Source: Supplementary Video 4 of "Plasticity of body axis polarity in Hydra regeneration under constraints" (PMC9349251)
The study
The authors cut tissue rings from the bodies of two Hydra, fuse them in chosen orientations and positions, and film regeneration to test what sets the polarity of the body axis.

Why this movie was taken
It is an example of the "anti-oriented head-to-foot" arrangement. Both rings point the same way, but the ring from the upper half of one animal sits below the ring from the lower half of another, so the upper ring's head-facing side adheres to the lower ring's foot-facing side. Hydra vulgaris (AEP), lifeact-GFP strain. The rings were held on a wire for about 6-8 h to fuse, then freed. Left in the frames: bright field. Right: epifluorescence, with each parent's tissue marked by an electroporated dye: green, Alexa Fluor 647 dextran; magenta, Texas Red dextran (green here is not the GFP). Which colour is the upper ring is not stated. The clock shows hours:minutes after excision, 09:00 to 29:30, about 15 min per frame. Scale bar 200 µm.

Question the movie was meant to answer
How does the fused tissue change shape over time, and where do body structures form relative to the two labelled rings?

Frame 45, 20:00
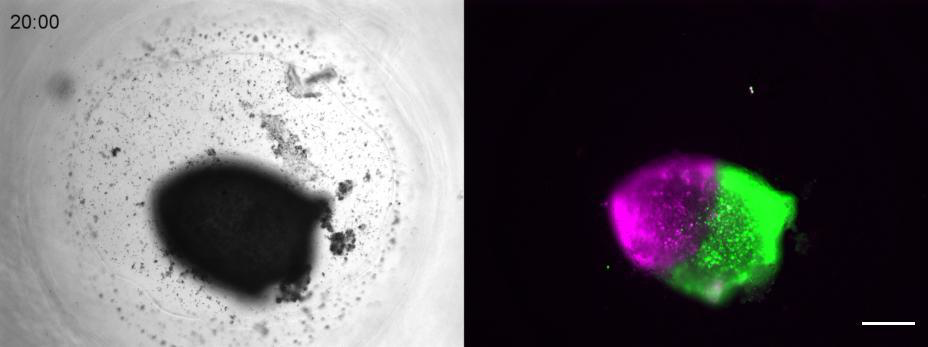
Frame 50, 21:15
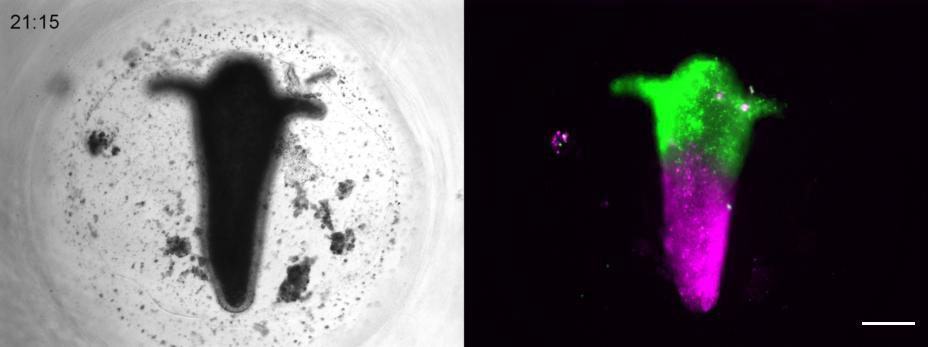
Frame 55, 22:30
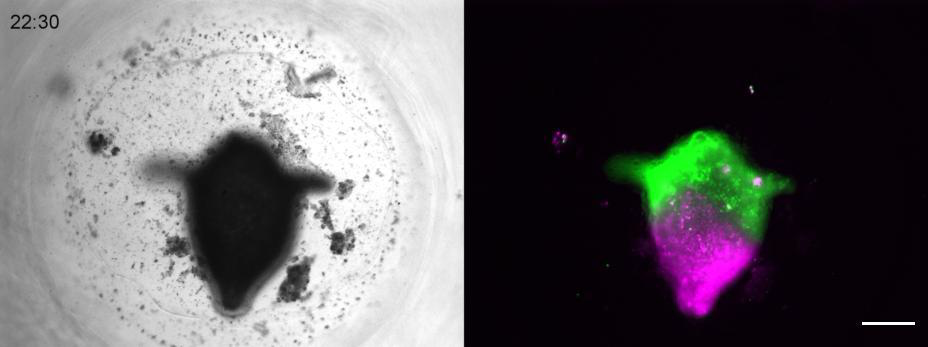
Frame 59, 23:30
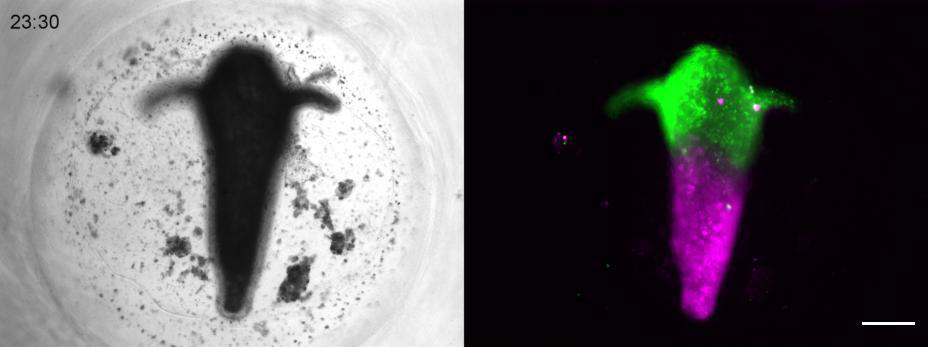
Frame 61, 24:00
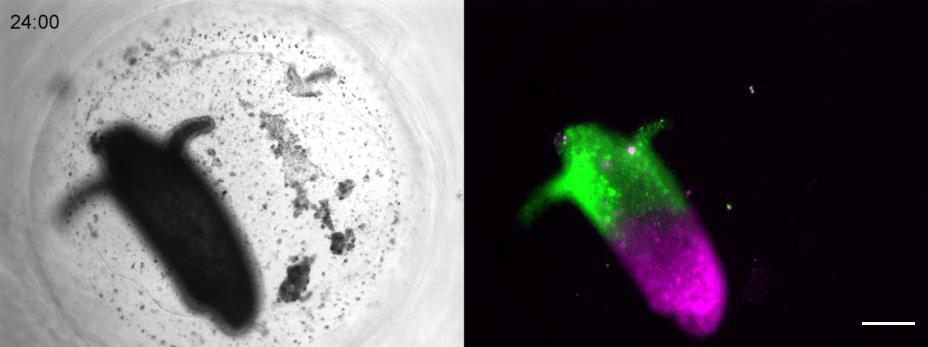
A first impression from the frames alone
The body seems to lose a large part of its volume as the head appears, and stays smaller. The notes treat shape changes as constant-volume muscle cycles. My rough outline estimates, treating the body as a solid of revolution, agree with that before 20:00. The rounded 15:45 and stretched 16:15 forms both come to about 60 million cubic µm, and the 19:00-20:00 forms to about 65-85 million. From 20:30 the same kind of estimate gives about 35-50 million, in stretched (21:15) and contracted (22:30, 28:30) poses alike. A closed Hydra shell is known to inflate osmotically, and a mouth lets it vent. My inference is that the cavity emptied between 20:00 and 20:30 and never reinflated. That would place the first opening slightly before the dye-bearing clump appears at 21:00.

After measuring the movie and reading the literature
Regenerating Hydra swells, then bursts as head appears
One fused Hydra graft slowly swelled for about five hours, then lost roughly a quarter to a half of its estimated volume as a clump of debris appeared beside its new head, which looks like the swelling-and-release cycle already known in Hydra regeneration.

What cannot be tested comes first: these movies show no lumen, hole or flow, there is no side view, and frames are 15 minutes apart. The cause of the volume change is therefore inferred. The change itself is measured, in one graft.

A regenerating Hydra graft is a closed bag of tissue in fresh water. Water is known to enter it until the wall tears or a mouth opens. The first reader suspected such an emptying as the head appeared. Segmenting every frame shows a real loss, but at a different time and less lasting than proposed.

Treated as a solid of revolution, the graft held about 47 million µm³ until 15:00, 72 at 18:30-20:00 and 88-98 at 20:30-20:45; by 21:00 it held 48-53. The step survives changes of threshold, tentacle removal and use of the fluorescence outline. The three peak frames are broad and may be flattened. Without them, seven earlier frames (66-79) still lie wholly above the fifteen later ones (45-61), a loss of about 27% rather than 45%. Dye signal was conserved, though partly saturated.

The loss falls between 20:45 and 21:00, the same interval in which the clump appears beside the head. No opening before the clump is needed. The body then partly refilled, to 61 by 22:45. Until 24:30 it was no smaller than at the start of the movie. After that, thin, tilted and blurred poses make the estimate so noisy that one artefactual fall (frame 82) exceeds the event itself, so I claim no second step and no lasting shrinkage.

Rapid losses occur in all five other movies opened, but only three of them (Videos 1, 5 and 6) have one clear of the image edge in a well-resolved pose. In Videos 1 and 6 they come with new debris hours before tentacles, and in Video 5 the graft refills. A collapse therefore does not by itself mark the first mouth.

The source Methods name 'osmotic inflations and abrupt shrinkages'; Figs 2D and S5, the figures of this arrangement, do not show this event. The nearest paper opened, Ferenc 2021, describes the cycle and its change to smaller releases once a mouth forms; a 2025 paper describes rupture with debris at the future head. What is left is one dated example of a known process. Whether a working mouth opened only after the tentacles would need filming of the head tip every few seconds with dye in the cavity.

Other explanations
1. Flattening along the viewing axis, no real loss (about 8% as sole cause). For: frames 46-48 are broad, nearly one pose, both tentacles in plane; no side view exists, so it cannot be excluded directly. Against: with those frames removed, seven frames in varied poses (66-79) still do not overlap the next fifteen (45-61).
2. Constant-volume muscle contraction (about 2%). Before 20:00 estimates hardly depend on body length (r = 0.39, 0.03, -0.26 within epochs); both contracted (21:00, 53) and stretched (21:15, 45) forms lie below the peak. Against me: after 21:00 length does bias the estimate.
3. Tentacle bases counted as body: raises the peak by at most about 10%.
4. Tissue shed rather than fluid (about 2%): clump is small and dye sum unchanged, with saturation as a caveat.
5. Further loss after 24:45: real or measurement bias, cannot tell.

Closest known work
Nearest opened: PMC8664257 (Ferenc 2021; passages read). Same: osmotic inflation of the lumen, rupture and deflation, then smaller and faster cycles once a mouth is stabilised. Differs: spheroids from tissue fragments, not ring doublets. Left as new: only this one dated event in a polarity-reversed doublet.
PMC11925399 (2025; passages read): ruptures at actin foci, mainly the future head; volume change and debris expulsion are among its criteria for a hole. Rupture imaged directly there, not here.
PMC12286253 (2025 review; passages read): phase I/II volume trace; early mouth lowers the release threshold.
PMC9349251 (source; passages read): names osmotic inflations and abrupt shrinkages.
PMC6818176 (Wang 2019): could not be opened; known only through citations.

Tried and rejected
First reader's date of 20:00-20:30: rejected, volume peaks at 20:30-20:45. 'Never reinflated': rejected in strict form (45 -> 61 from 21:15 to 22:45). A second venting at 24:45: not kept, within later measurement noise. A dark patch near the head tip in frames 46-48 as the future clump: seen by eye, but the local-contrast measure also picked wall and debris, so not used. Magenta spot at the upper tentacle as clump precursor: rejected, it remains there at 21:00. Core brightness as an independent gauge: rejected. The first multi-movie run gave no output and was repeated.

